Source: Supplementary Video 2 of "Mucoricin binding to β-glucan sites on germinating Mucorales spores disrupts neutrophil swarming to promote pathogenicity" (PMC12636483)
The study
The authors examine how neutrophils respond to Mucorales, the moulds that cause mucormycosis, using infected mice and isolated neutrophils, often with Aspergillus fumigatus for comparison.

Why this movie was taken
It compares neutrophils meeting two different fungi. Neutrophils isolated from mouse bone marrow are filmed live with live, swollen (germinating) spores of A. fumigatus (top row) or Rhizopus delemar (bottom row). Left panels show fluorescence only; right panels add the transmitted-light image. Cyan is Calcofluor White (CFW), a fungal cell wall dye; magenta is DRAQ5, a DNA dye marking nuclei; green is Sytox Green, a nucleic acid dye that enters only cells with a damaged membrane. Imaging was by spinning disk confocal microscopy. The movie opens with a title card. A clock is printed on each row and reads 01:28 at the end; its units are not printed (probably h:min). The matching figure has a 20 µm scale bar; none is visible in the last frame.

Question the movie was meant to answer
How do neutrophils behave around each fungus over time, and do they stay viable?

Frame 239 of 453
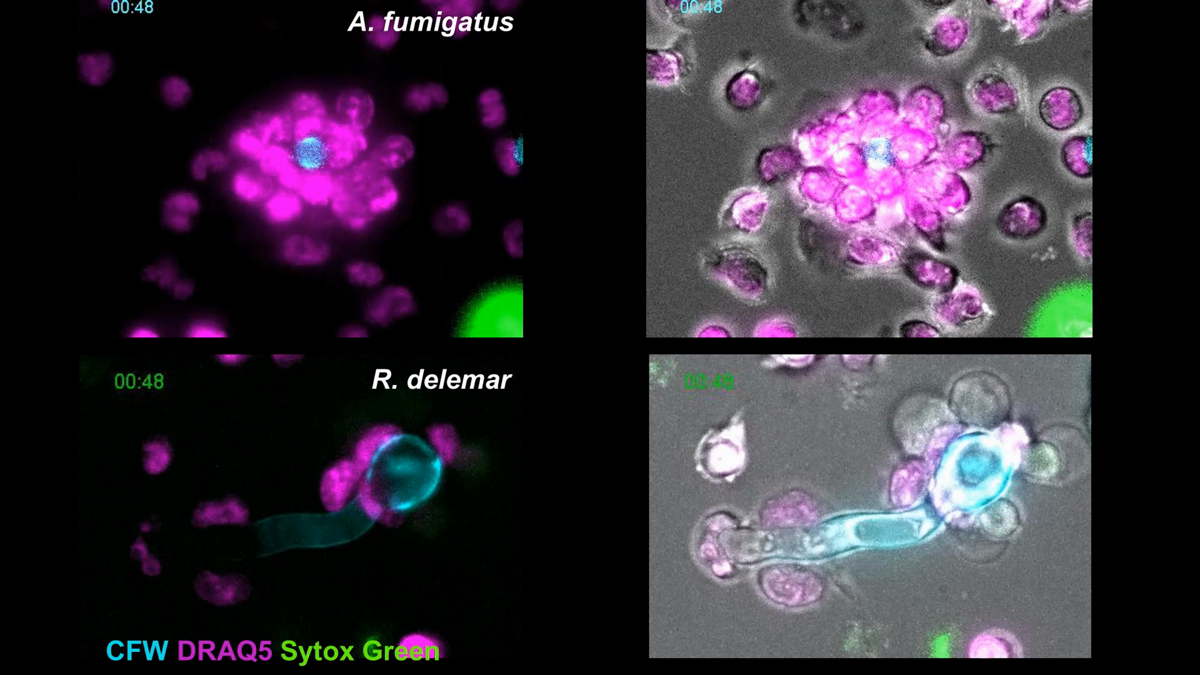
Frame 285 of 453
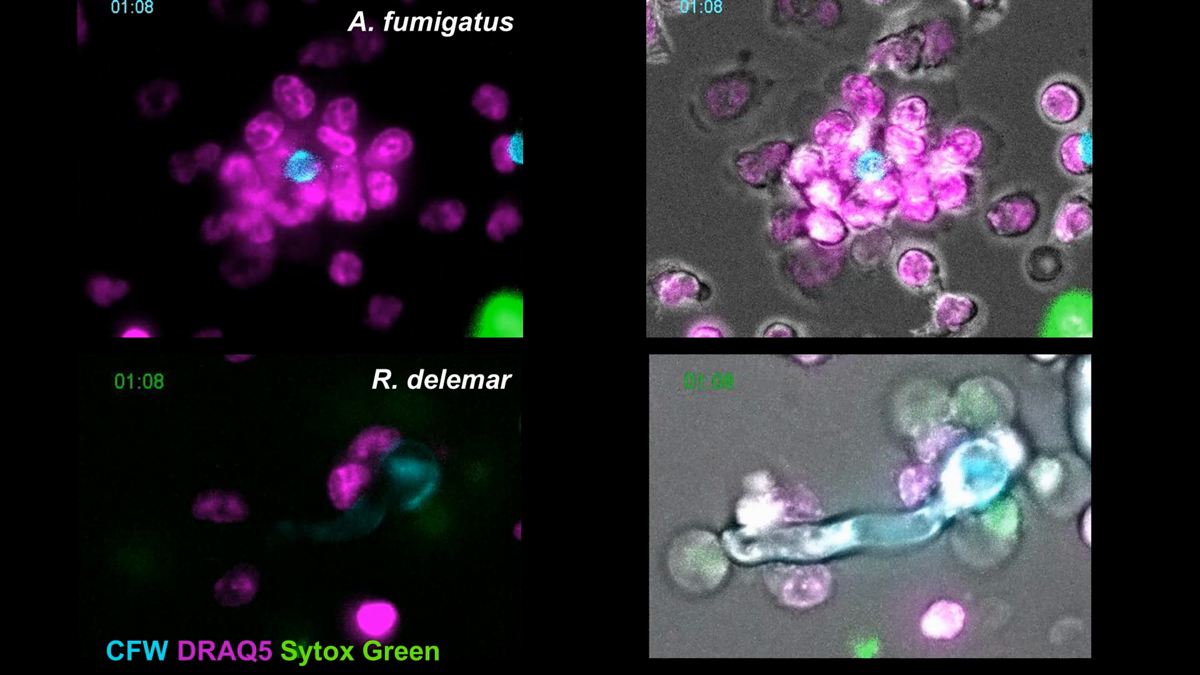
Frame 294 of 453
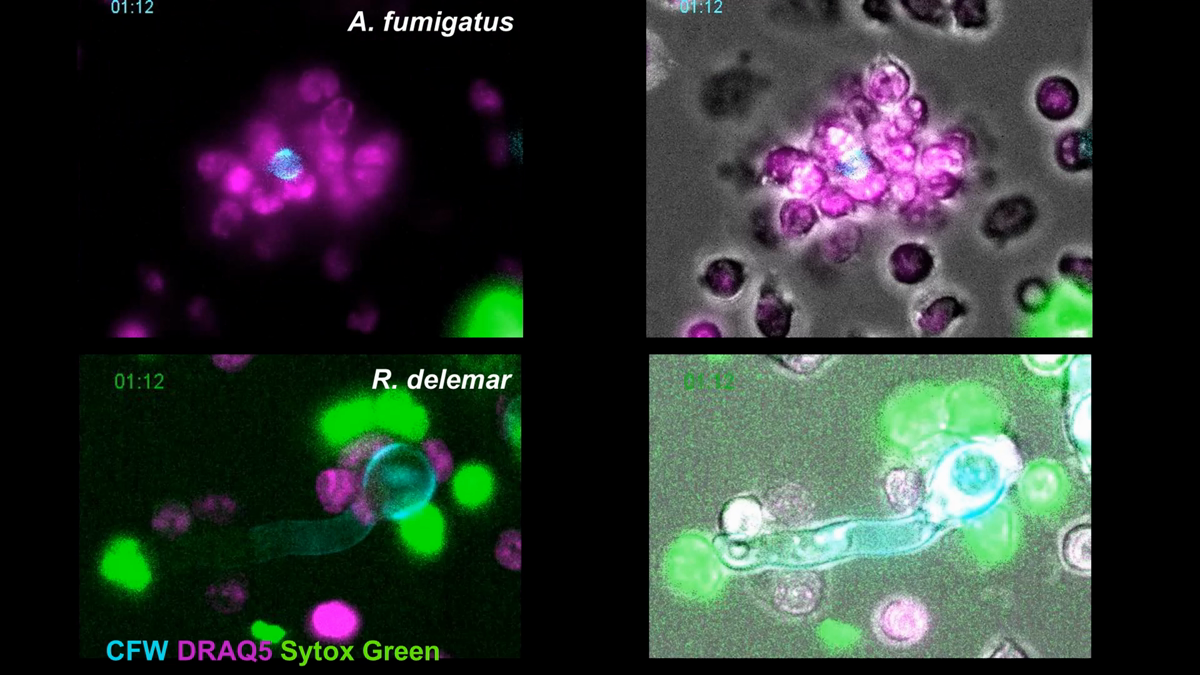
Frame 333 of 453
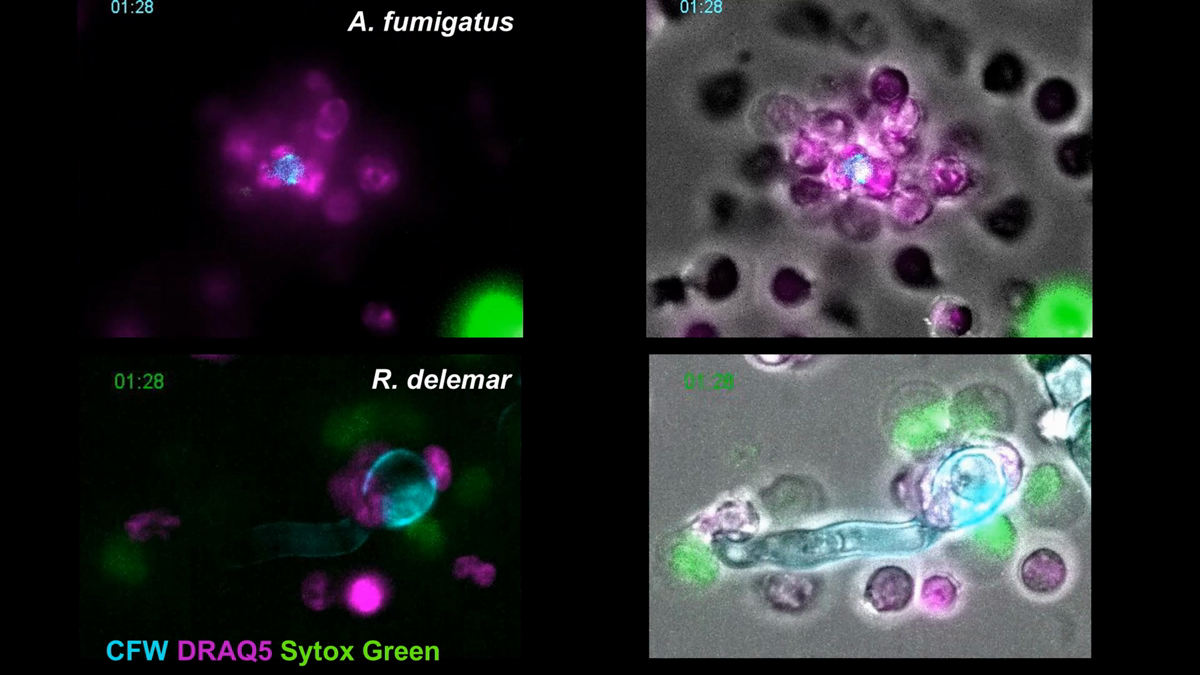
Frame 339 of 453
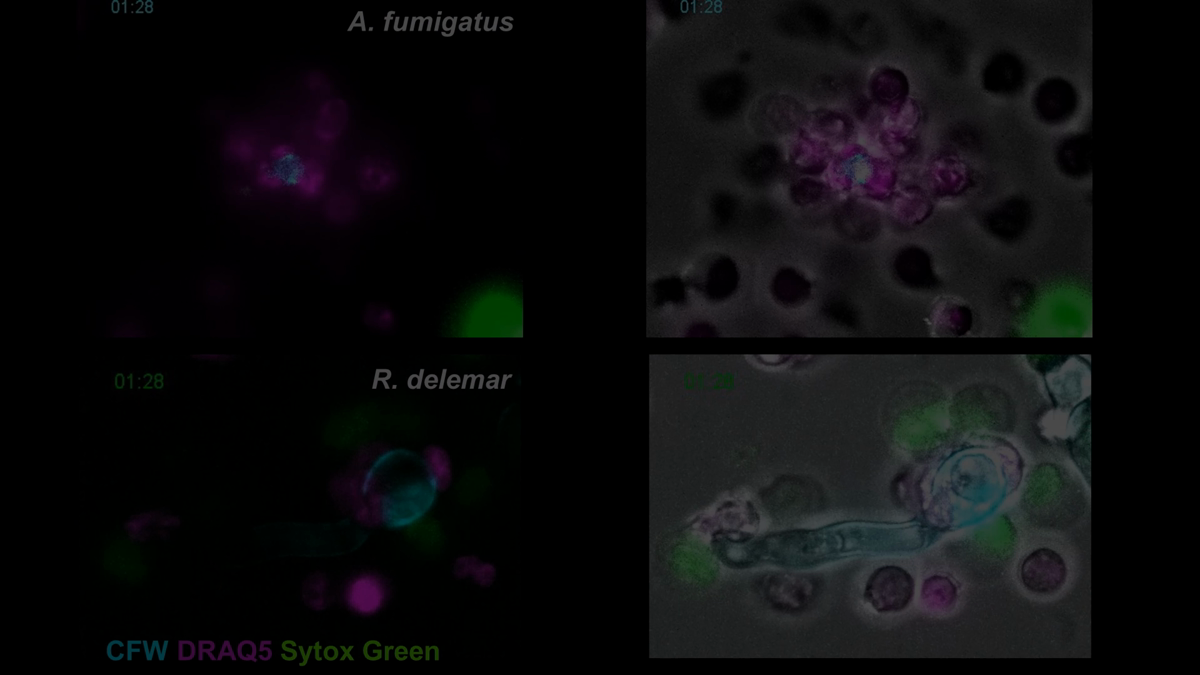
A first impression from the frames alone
Neutrophils on R. delemar balloon, fade in DRAQ5, and only then leak; the stain stays inside round limits. From about 00:34, pale spheres up to a cell wide bulge from the spore. Several show a rounded inner body inside a clear outer shell. They are DRAQ5-poor at 00:40, before clear Sytox, and Sytox then slowly fills mainly the inner body and stays there to 01:28. Early swelling with contained nucleic acid fits lytic death (pyroptosis- or necroptosis-like, toxin pore or osmotic failure) better than a spread NET. DRAQ5 loss before Sytox entry suggests nuclear decondensation or DNA dilution while the membrane still excludes Sytox. An incomplete NET programme is not excluded.

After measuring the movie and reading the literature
Neutrophils touching Rhizopus balloon and turn leaky
Six white blood cells touching one germinating mould spore swelled into clear bubbles around a rounded inner body, lost one DNA dye, and slowly took up a second dye that enters only leaky cells; why they die was not tested.

What cannot be tested comes first: these files hold no raw Sytox at constant scaling, no z-stack, no membrane dye and no death-pathway mutants. The cause is therefore open, and everything below concerns one germling.

Six neutrophils touching it balloon, starting at 00:34; each becomes a pale sphere with a rounded inner body inside a clear shell. At least four other touching cells stay DRAQ5-positive to 01:22, so contact does not doom every cell in this time. In two of the six (tube tip, upper flank) the shell is clearly present while the nucleus is still DRAQ5-positive. In the tip cell summed DRAQ5 then falls from 42 to 2.2 between 00:48 and 00:54 while a neighbour stays bright, which excludes bleaching.

The statement that cells 'only then' leak is not confirmed. Of four timed cells, two show DRAQ5 and Sytox together; in the other two any lag is one or two images. One of these, the upper flank, does favour DRAQ5 first, but its baseline is biased. What is slow is the later climb of Sytox. Green is displayed near its floor except at 01:12, when it is raised at least about four-fold; the paper's 72' panel matches that time. Decondensation behind a membrane that still excludes Sytox is thus not shown; dye exchange remains possible.

Containment is partial. At 01:12 three of five green cells are separate compact blobs, the two top cells merge, and no long strands are seen. Glow and clipping limit this, and one cell's Sytox later declines.

The best class is lytic, swelling death. Fig 4B has a look-alike: large Annexin V spheres with PI-positive bodies, about four by spores and two away from them. The paper marks the balloons but writes 'blebbing and nuclear condensation' and concludes apoptosis. Apoptosis with rapid secondary necrosis stays possible, since Annexin+/PI- cells and caspase-inhibitor rescue support it; gasdermin E pyroptosis would also fit the rescue, untested.

Nearest precedents are PVL-swollen human neutrophils and nuclei, staphylococcal toxin death without NETs, incomplete NETs with Pseudomonas and candidalysin's compact structures. New here is only the per-cell sequence and the challenge to the label. The other two movies cannot test it, and the A. fumigatus row has one late shelled cell, so the contrast is of timing and number. Raw Sytox, a membrane dye and gasdermin-deficient cells would decide.

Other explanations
None of the pathways was tested here.
1. Gasdermin-E pyroptosis after caspase-3 (about 25%). For: reconciles swelling with cluster preservation by z-DEVD and z-VAD; mouse neutrophil precedent. Against: no gasdermin data; precedent is spontaneous death over hours.
2. Direct membrane damage by a fungal factor (about 25%). For: speed, proximity, PVL-like rounding and swelling. Against: no pore activity shown; paper attributes death to mucoricin.
3. Incomplete NETosis or leukotoxic hypercitrullination (about 20%). For: lobes merge to a ball, contained DNA. Against: paper reports no citrullinated H3 around swarms, not stated for this killing condition; shell precedes chromatin filling in the 2 ordered cells.
4. Apoptosis with fast secondary necrosis, the authors' reading (about 20%). For: Annexin+/PI- cells (about 36% by eye, Fig 4C), caspase inhibitors, brief nuclear rounding. Against: swelling rather than shrinkage, permeability within minutes.
5. Focus or bleaching (under 5% for the tip cell): lower flank stays bright. Higher for part of the upper flank record.
6. DRAQ5 loss caused by Sytox exchange (about 40% as a contributor): overlapping onset, green objects almost free of DRAQ5 at 01:12. No literature test found.

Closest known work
NEAREST: PMC12636483 (source, opened): the same cells, balloons already marked; called blebbing, condensation, apoptosis. Left as new: only the per-cell sequence and the swelling/lytic reading.
PMC2798753 (opened passages): PVL rounds and swells human neutrophils and nuclei without apoptotic features; bacterial toxin.
PMC5529471 (opened passages): S. aureus toxins give Sytox-positive neutrophils without expelled DNA or citH3.
PMC10776763 (opened passages): caspase-3/GSDME lytic death of mouse bone-marrow neutrophils; spontaneous, slower.
PMC11984736 (opened passages): Pseudomonas, mouse neutrophils, decondensed DNA with incomplete NET extrusion.
PMC10626426 (opened passages): candidalysin, compact NET-like structures over hours in human cells.
PMC6138659 (opened passages): chromatin swelling inside an intact membrane before NET release; PMA.

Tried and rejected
DRAQ5-first order: sought in 4 cells; overlap in 2, at most 1-2 images of lag in 2. My earlier wording that tip onset was exactly simultaneous is narrowed, because 0.5 at 00:50 is within the blank level of about 1. Bleaching/focus: rejected for the tip, not fully for the upper flank. Frames 00:32, 00:42 and 01:04-01:08 are defocused by eye; global sharpness did not flag them all. First colour unmix fitted poorly (residual sd 5.3); fixed ratios then used, leaving a -1.3 bias in the upper flank. Top-left and top-right areas are contaminated by neighbours or the label and were not timed. Radial shell fits depended on the centre, so no micrometre sizes. Mucoricin test in media-4 impossible (no transmitted light or Sytox). A. fumigatus: green cell and streak at 01:18 only (226 vs 10-15 in adjacent images); passing dead cell or display change cannot be separated. Late shelled cell at 01:24 speaks against absolute selectivity.

